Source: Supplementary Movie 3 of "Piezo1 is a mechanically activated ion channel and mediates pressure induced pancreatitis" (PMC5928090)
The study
The authors ask whether mechanically activated ion channels, in particular the cation channel Piezo1, have a role in the mouse pancreas and in pancreatitis, using pressure in the pancreatic duct, drugs and mouse genetics.

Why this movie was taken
It is part of a set testing how isolated pancreatic acini (clusters of acinar cells) respond to Yoda1, a chemical Piezo1 agonist. These acini come from Piezo1aciKO mice, in which tamoxifen-induced Cre under the Ptf1a promoter deletes Piezo1 in acinar cells. Cells are loaded with the calcium indicator Calcium 6-QF (green, brighter when intracellular calcium rises). Single panel, live widefield imaging, ×20 objective, room temperature, bath with 2 mM calcium. The methods say Yoda1 (25 µM) is added 30 s after recording starts; an on-screen label names it. The printed clock runs from 00:00 to 03:00 (min:s). The green bar near the bottom is probably a scale bar; its length is not stated for the movie.

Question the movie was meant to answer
What, if anything, happens to intracellular calcium in Piezo1-deleted acini over the recording when Yoda1 is added?

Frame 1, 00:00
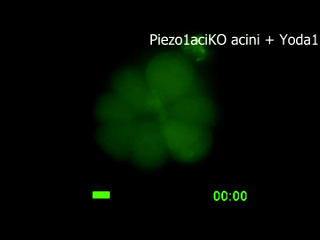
Pancreatic acinar cells sit here as an isolated acinus at rest, about seven or eight cells in a rosette, with their apices presumably pointing inward to a small shared lumen and their broad bases facing the bath. In other work, secretagogues such as acetylcholine or CCK make these cells release calcium from the ER through IP3 receptors. Brief apical rises drive zymogen granule exocytosis, whereas large sustained rises, fed by entry from outside, can activate digestive enzymes inside the cell and injure it. Piezo1 is a stretch-gated cation channel that could supply such entry, and Yoda1 opens it without pressure. Because Cre should have deleted Piezo1 in these acinar cells, the experiment asks whether Yoda1 still raises calcium when 2 mM is available outside.

By the methods, Yoda1 is not yet present, so this is the baseline. Calcium 6-QF is dim and fairly even within each cell, consistent with low resting calcium and no wave under way. The rounded cell at one edge and a neighbour across the centre are slightly brighter, which could reflect dye loading or thickness in widefield as easily as calcium. The brighter, speckled body outside the rosette is probably a damaged cell or fragment with trapped dye, so it is a poor guide to the response.

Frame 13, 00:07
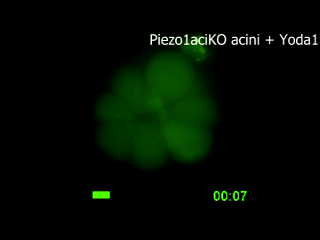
The acinar cells stay at rest through these first seven seconds, holding cytosolic calcium steady with no spike, apical flash or wave passing between neighbours. Calcium 6-QF keeps the same level in each cell, and the rounded edge cell and its counterpart across the centre remain slightly brighter without gaining on the others. That constancy favours dye loading or cell thickness as the reason for their difference, though a stable, slightly higher resting calcium is not excluded.

By the methods Yoda1 is still more than 20 s away, so this says nothing yet about Piezo1. It does show a quiet baseline: calcium pumps in the plasma membrane and ER are presumably matching the slow leak from the 2 mM bath, and these cells are not oscillating spontaneously over this short window. A later rise would therefore stand out.

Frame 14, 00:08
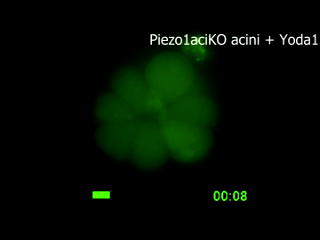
The acinar cells show a shared step up in Calcium 6-QF within this second, but it is probably not a calcium signal. Every cell, the lumenal region and the damaged fragment outside all brighten together by about 3 to 7% in a single frame. No cell leads, and no rise starts at an apical pole and spreads toward the base. Even coupled cells would not be expected to rise this uniformly within a fraction of a second, and a damaged fragment should not join them, so a change in illumination or exposure is the likelier cause.

In other work, agonist-evoked signals in these cells typically start apically, where IP3 receptors are concentrated, so the inward-facing tips are the place to watch. Calcium 6-QF there is slightly stronger than in the surrounding cytoplasm, but it was so before and gains only its share of the common step. That probably reflects overlapping cells or dye held near the lumen. By the methods Yoda1 is still about 20 s away, so the cells are best read as still at rest.

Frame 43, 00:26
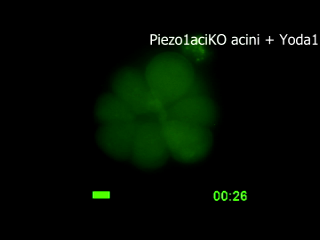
The acinar cells hold their resting calcium through these 18 seconds, nearly the whole period before Yoda1, which by the methods is still about 4 s away. No cell shows a Calcium 6-QF rise at its apex or across its cytoplasm, and the order of brighter and dimmer cells is unchanged, including the two brighter ones. If anything the acinus is very slightly dimmer overall, including around the lumen. Because the dimming is shared rather than confined to one cell, mild dye bleaching or focus drift is more likely than calcium clearance.

In other work, local apical spikes in acinar cells last seconds, while global oscillations can be spaced a minute or more apart. This baseline therefore argues against frequent spontaneous spiking but cannot exclude slow oscillation. A single later transient in one cell would be weak evidence for Yoda1 action; a rise shared by many cells soon after addition would be stronger.

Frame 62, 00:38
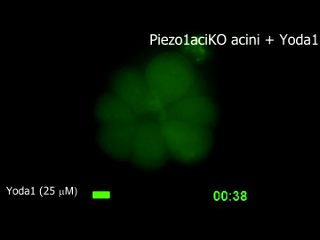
The acinar cells meet Yoda1 in this interval and, about 8 s after its nominal addition, still hold resting calcium. The on-screen label is fully present by 00:30, matching the methods. Calcium 6-QF rises in no cell: there is no apical spike near the lumen, no brightening from the base, where bath calcium would enter, and no wave between neighbours. The two brighter cells keep their lead without gaining.

This is what loss of Piezo1 would predict, since Yoda1 would have no channel to open and pumps would keep balancing the resting leak. It is too early to conclude that, because the drug must still mix through the bath and partition into membranes, and Piezo1-expressing cells can take several seconds or longer to respond. The acinus also stays in place without a transient, so adding the solution caused no obvious mechanical calcium response, though nothing here independently confirms that the drug has reached the cells.

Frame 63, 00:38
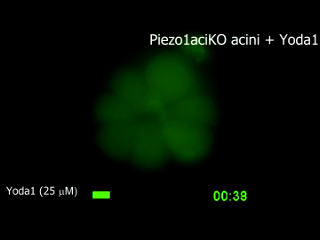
The acinar cells still hold resting calcium within this same second, about 8 s after the nominal addition of Yoda1. Their borders, the lumenal region and the speckled fragment outside the rosette all blur together, so this is a focus shift rather than cell swelling or dye release. Calcium 6-QF stays at about the same level across the cell bodies, with no spike at the apices and no cell brightening ahead of its neighbours.

The sudden defocus probably means the dish or fluid was disturbed, perhaps by the drug being pipetted in. If so, Yoda1 may be reaching the cells only now, and the quiet seconds since 00:30 would count for less as evidence of a missing response than I implied. Any such disturbance has not yet raised calcium, but less than a second is too short to judge either a mechanical response or Yoda1 action.

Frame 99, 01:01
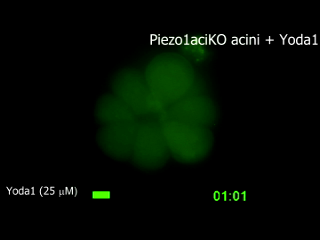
The acinar cells still hold resting calcium about 31 s after the nominal addition of Yoda1. No cell shows a Calcium 6-QF spike at its apex, a rise from its base or a wave passing to a neighbour, and the brighter edge cell and its counterpart have not gained on the rest. Cell borders sharpened again by 00:42 with the cells in place and their shapes unchanged, which supports a brief focus disturbance at 00:38 rather than swelling or injury.

Even if Yoda1 arrived only with that disturbance, the cells have now had over 20 s of possible exposure. The silence is therefore better evidence than before that Yoda1 is opening no substantial calcium entry route here, as expected if Piezo1 is gone. A small influx matched by the pumps, or a delayed response, remains possible. Nothing yet shows that these cells could respond to another stimulus, so dye responsiveness and drug delivery are still assumed.

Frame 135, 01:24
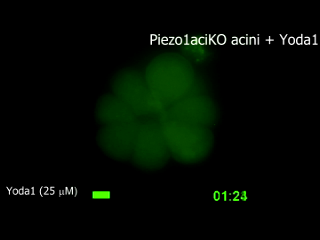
The acinar cells still hold resting calcium about 54 s after the nominal addition of Yoda1, or roughly 45 s after the focus disturbance if that marked its arrival. Calcium 6-QF does not climb in any cell, whether near the lumen or at the bases, and the two brighter cells keep their lead without gaining. If anything the acinus is marginally dimmer as a whole, which again fits mild bleaching.

The longer silence weakens the idea of a merely slow response. A channel held open by Yoda1 with 2 mM calcium outside would be expected to keep feeding calcium in, and acinar cells typically amplify such entry through calcium-sensitive release from the ER; neither a gradual build-up nor a regenerative wave appears. The cells also keep smooth outlines without blebbing, so there is no visible injury. Bleaching could still mask a very small rise, and drug delivery remains unconfirmed.

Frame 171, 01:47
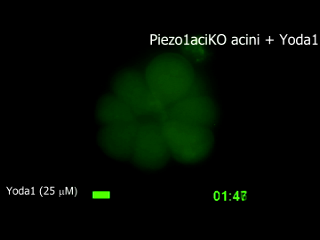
One acinar cell now breaks the silence with a brief calcium rise about 63 s after nominal Yoda1 addition. A dim neighbour touching the edge cell brightens at its lumenal end from about 01:33. Calcium 6-QF reaches about 15% above its level there by 01:37, while the cell body gains only about 5% and the outer base even less. The signal is back near baseline by about 01:43. The other cells, including the edge cell, show no comparable rise, so this is not a shared focus or lighting change.

A rise that is strongest at the apex and ends in about ten seconds looks like local ER release, and in other work apical IP3 receptors generate such signals (PMC3504040). Pumps presumably then cleared it, and any gap-junction coupling did not recruit neighbours. Unstimulated acinar cells can also oscillate spontaneously (about half of cells in mouse pancreas slices, PMC9165796), so Yoda1 need not be the cause. Residual Piezo1 after incomplete recombination, or a slow off-target effect, could also explain it. The brevity and confinement to one cell argue against sustained, shared entry, and this cell at least shows that its dye and release machinery still work.

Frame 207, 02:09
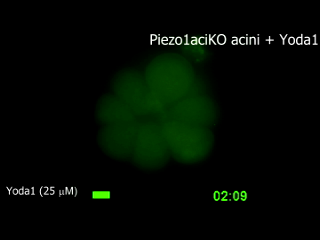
The acinar cells settle back to quiet for most of this interval, reaching about 99 s after nominal Yoda1 addition. The neighbour that fired at 01:33 does not clearly repeat, and no other cell shows a distinct Calcium 6-QF transient or wave, though the cell across the rosette beside the brighter counterpart begins to edge upward in the last second or so. Otherwise the rosette dims by about 4 to 6%, and so does the speckled fragment outside it. A probably damaged fragment should not be clearing calcium in step with the acinus, so this favours bleaching or a small focus change over a real fall in calcium.

The quiet bears on the drug's specificity. If 25 µM Yoda1 strongly emptied the ER, opened other calcium channels or made membranes leaky, these cells should brighten broadly even without Piezo1. They have not, so any such off-target action is probably weak or slow, provided the drug arrived. A single cell firing once also fits sporadic release better than a channel held open. Reading the silence as loss of Piezo1 still depends on Piezo1-expressing acini responding under the same conditions.

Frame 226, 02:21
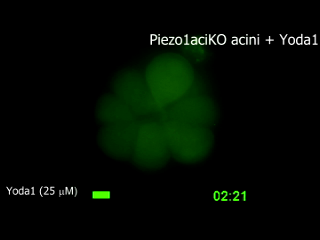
Several acinar cells now begin to raise cytosolic calcium in turn, about 100 s after nominal Yoda1 addition. The cell across the rosette, beside the brighter counterpart, goes first: its apex steps up by about 02:12, the cell holds near 10% above rest, then climbs again toward about 20% by 02:21. The apex of the neighbour that fired at 01:33 also brightens weakly at about 02:11. The edge cell follows, rising from about 02:14, passing halfway near 02:17 and reaching about 25% above rest by 02:21, with its tapered apex now revealed.

In the edge cell and the cell across the rosette, Calcium 6-QF rises in the lumenal part a second or more before the outer base, though overlap of the tips could contribute. That order suits release through apical IP3 receptors better than entry across the broad basal membrane. The flanking cell on the edge cell's other side stays dim, so there is no simple spread to every contact. Sporadic spontaneous activity, residual Piezo1 after incomplete recombination or a slow off-target Yoda1 effect could each start such a burst.

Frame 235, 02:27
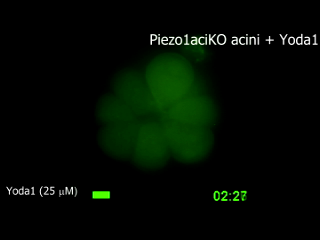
The flanking acinar cell on the edge cell's other side now joins in, raising its calcium from about 02:22. Calcium 6-QF climbs fastest near 02:23 and reaches a plateau about 30% above rest by 02:27. Its lumenal end rises about two seconds before its outer base, which suits apical IP3-receptor release spreading basally rather than entry across the base. The edge cell stays elevated and gains a small second increment at about 02:26, so its signal has lasted longer than a typical brief apical spike. The cell across the rosette peaks at about 02:23 and begins to decline.

A partly hidden cell between the edge cell and the flanking cell starts to brighten at about 02:25. The flanking cell thus follows the edge cell by about 7 s, with the hidden cell next. In other work calcium signals pass between acinar cells through gap junctions, or possibly by released ATP (PMC9165796), but independent firing would look similar. The remaining cells stay near rest. A staggered, patchy response fits local recruitment better than synchronous Yoda1-driven entry, although residual Piezo1 or off-target action remains possible.

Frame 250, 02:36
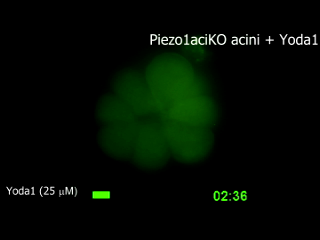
The acinar cells are now passing through staggered calcium rises rather than sharing one response. The flanking cell steps up again from about 02:31, fastest at 02:33, to roughly 50% above rest, and is the brightest cell by 02:36. The partly hidden cell beside it, already rising since about 02:25, keeps climbing and blurs the edge cell's inner border. The neighbour that fired at 01:33 fires again at its apex, peaking about 13% up near 02:35. The edge cell has only begun to fall from its 02:27 peak and levels off still well above rest, while the cell across the rosette fades steadily.

SERCA and plasma-membrane pumps are presumably beginning to clear the earliest responders. Decline in some cells while others rise, with Yoda1 presumably still present, fits release transients better than continuous Piezo1 entry, though channel inactivation or residual Piezo1 is not excluded. The near-simultaneous step in two cells on opposite sides of the edge cell could mean coupling or a shared signal such as ATP, but chance is possible. The flanking cell's signal now extends toward its base, as expected once an apical rise has become global.

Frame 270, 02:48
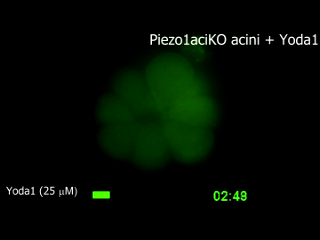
The flanking acinar cell adds one more calcium step, then begins to recover. Calcium 6-QF pauses at about 02:37, climbs again fastest near 02:39 and peaks at 02:42, about 70% above its level before 02:22, then falls by 02:48. Together with the steps at 02:23 and 02:33, it rose in three stages about 10 and then 6 s apart, with almost no fall between them. That is a staircase rather than separate spikes: repeated ER release outrunning the pumps is a likely reading, but uneven calcium entry could also give it, and the shortening interval does not establish a rhythm.

The partly hidden cell peaks at the same time but falls more slowly afterwards, so out-of-focus light from the flanking cell cannot fully explain its signal. It has its own rise, perhaps coupled through gap junctions. The edge cell keeps declining and does not join this step, and the neighbour that fired at 01:33 also fades. A cell farther round the rosette shows only a small, brief gain near 02:42. The strongest calcium load therefore stays in two adjoining cells, and its link to Yoda1 is unresolved.

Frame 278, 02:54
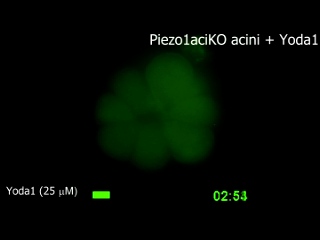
The flanking acinar cell is now clearing its calcium without firing again: Calcium 6-QF falls through the whole cell, from clearly the brightest in the rosette at 02:48 to about the edge cell's level by 02:54. The partly hidden cell lags, then falls faster in the last few seconds, and the edge cell drifts slightly lower. SERCA and plasma-membrane pumps are presumably now outpacing release and any entry, returning calcium to the ER and the bath.

No further step interrupts this fall, so the staircase was a short burst rather than a lasting oscillation. Recovery with Yoda1 presumably still present also argues against sustained entry through an open channel, although channel inactivation remains possible. As these cells settle, a previously quiet cell on the opposite side of the rosette starts to brighten by about 5% from 02:51, away from the burst. The change is small, but its neighbours are not gaining with it, so activity may be appearing elsewhere rather than simply ending.

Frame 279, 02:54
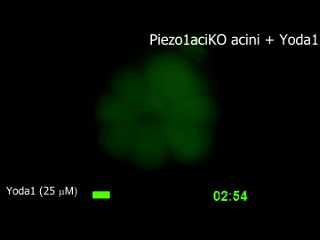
The acinar cells show no clear new calcium event within this same second; the acinus has slipped out of focus. Borders, the lumenal region and the speckled fragment outside all soften together, so the edge cell's haze is spread light rather than swelling. The flanking cell and the partly hidden cell lose roughly 10% of their Calcium 6-QF in a single frame. Most of that sudden drop is probably out-of-focus signal lost from cells at another depth, since the fragment drops too and pumps had been lowering these cells more gradually. The settling pattern therefore continues, but its apparent pace here cannot be trusted.

This resembles the blur at 00:38, yet no new addition is labelled. Such shifts can therefore probably occur without drug delivery, which weakens my suggestion that the earlier one marked Yoda1's arrival. If fluid or the dish moved, the cells show no immediate mechanical calcium response, but under a second is too short to exclude one.

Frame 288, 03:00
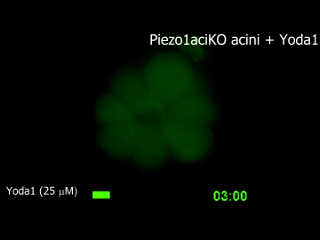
As the main burst ends, calcium rises in other cells of the rosette. The flanking and partly hidden cells fall to about their levels before the burst, though part of that drop came with the focus shift, and the edge cell dims back to roughly its original small lead. Pumps in the ER and plasma membrane have presumably outpaced release and entry. On the opposite side, one cell keeps brightening through its body to about 13% above its 02:50 level. The cell beside it brightens steeply at its lumenal end from about 02:57, by some 20%, while its base changes little. The neighbour that fired at 01:33 brightens again at its apex. Their staggered, cell-by-cell timing is unlike refocusing, but the recording ends before these rises can peak or recover.

Overall, these acini showed no prompt, shared or sustained Yoda1 response, but most cells eventually took part in brief, staggered rises, often strongest or earliest at the apex, without visible injury. That fits loss of Piezo1-mediated entry with spontaneous or weakly driven release remaining. Attributing the difference to the deletion still requires matched Piezo1-expressing acini and proof of drug delivery.

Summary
Pancreatic acinar cells keep cytosolic calcium low by pumping it into the ER and out across the plasma membrane. In other work, release through apical IP3 receptors, sometimes sustained by entry, drives enzyme secretion. Here Piezo1 should be deleted, so Yoda1 should lack its main entry route. The acinus was quiet before Yoda1 and for about a minute after nominal addition. A uniform step of about 5% at 00:08 was probably a lighting change, and Calcium 6-QF then faded by roughly a quarter by 02:03, probably by bleaching. At 01:33 a neighbour of the edge cell fired briefly at its apex (about 15%, over by 01:43). From about 02:08 the cell across the rosette rose, then the edge cell from 02:14 (each over 20%), the flanking cell from 02:22 and a partly hidden cell from 02:25. The flanking cell climbed in three steps to about 70% above rest at 02:42. The neighbour fired again at its apex near 02:35. By 03:00 these main responders were near rest, but cells on the opposite side were just starting to rise. No cell visibly blebbed or swelled.

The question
Intracellular calcium showed no prompt, shared or sustained rise after Yoda1. Frames at 00:38 and 01:01 show the cells at baseline, and 02:09 shows them largely so. Transient, staggered rises appeared in one cell at 01:33 and in most cells from about 02:08, so "no change at all" would be wrong. In the companion wild-type movie, some cells were already rising before the Yoda1 label, but rises then spread to most of the cluster and half of it was still about 50% or more above the start at 03:00. Here at most about a seventh of the acinus exceeded its early level by 20%, and none did at the end. That supports loss of sustained Piezo1-mediated entry. It remains one acinus per condition, with possible differences in display scaling and bleaching, no positive-control stimulus and unconfirmed drug delivery. The late rises could be spontaneous (about half of unstimulated cells oscillate in mouse pancreas slices, PMC9165796), residual Piezo1 or off-target.

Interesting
1. Cells fired seconds apart after a long silence, ending on the side opposite the main burst. This could mean gap-junction spread or released ATP, but non-adjacent cells also rose, so a shared or slow trigger is possible. Confidence: fairly high for the staggering, low for mechanism. Test with carbenoxolone, apyrase and vehicle-only recordings.

2. Several rises were strongest or earliest at the lumenal end, and the flanking cell's apex led its base by about 2 s before it climbed in steps about 10 and 6 s apart. This suggests apical ER release, perhaps supported by weak entry. Confidence: fairly high for the apical lead in that cell, moderate for its source. Test with IP3-receptor block, SERCA inhibition and calcium-free bath, using faster confocal imaging.

3. Response sizes varied widely, from under 10% to about 70% or more. Mosaic Cre recombination could leave residual Piezo1 in the strongest cells, or excitability could differ. Confidence: low. Test with a Cre reporter and single-cell Piezo1 transcript detection after imaging, then finish with CCK to check every cell can respond.

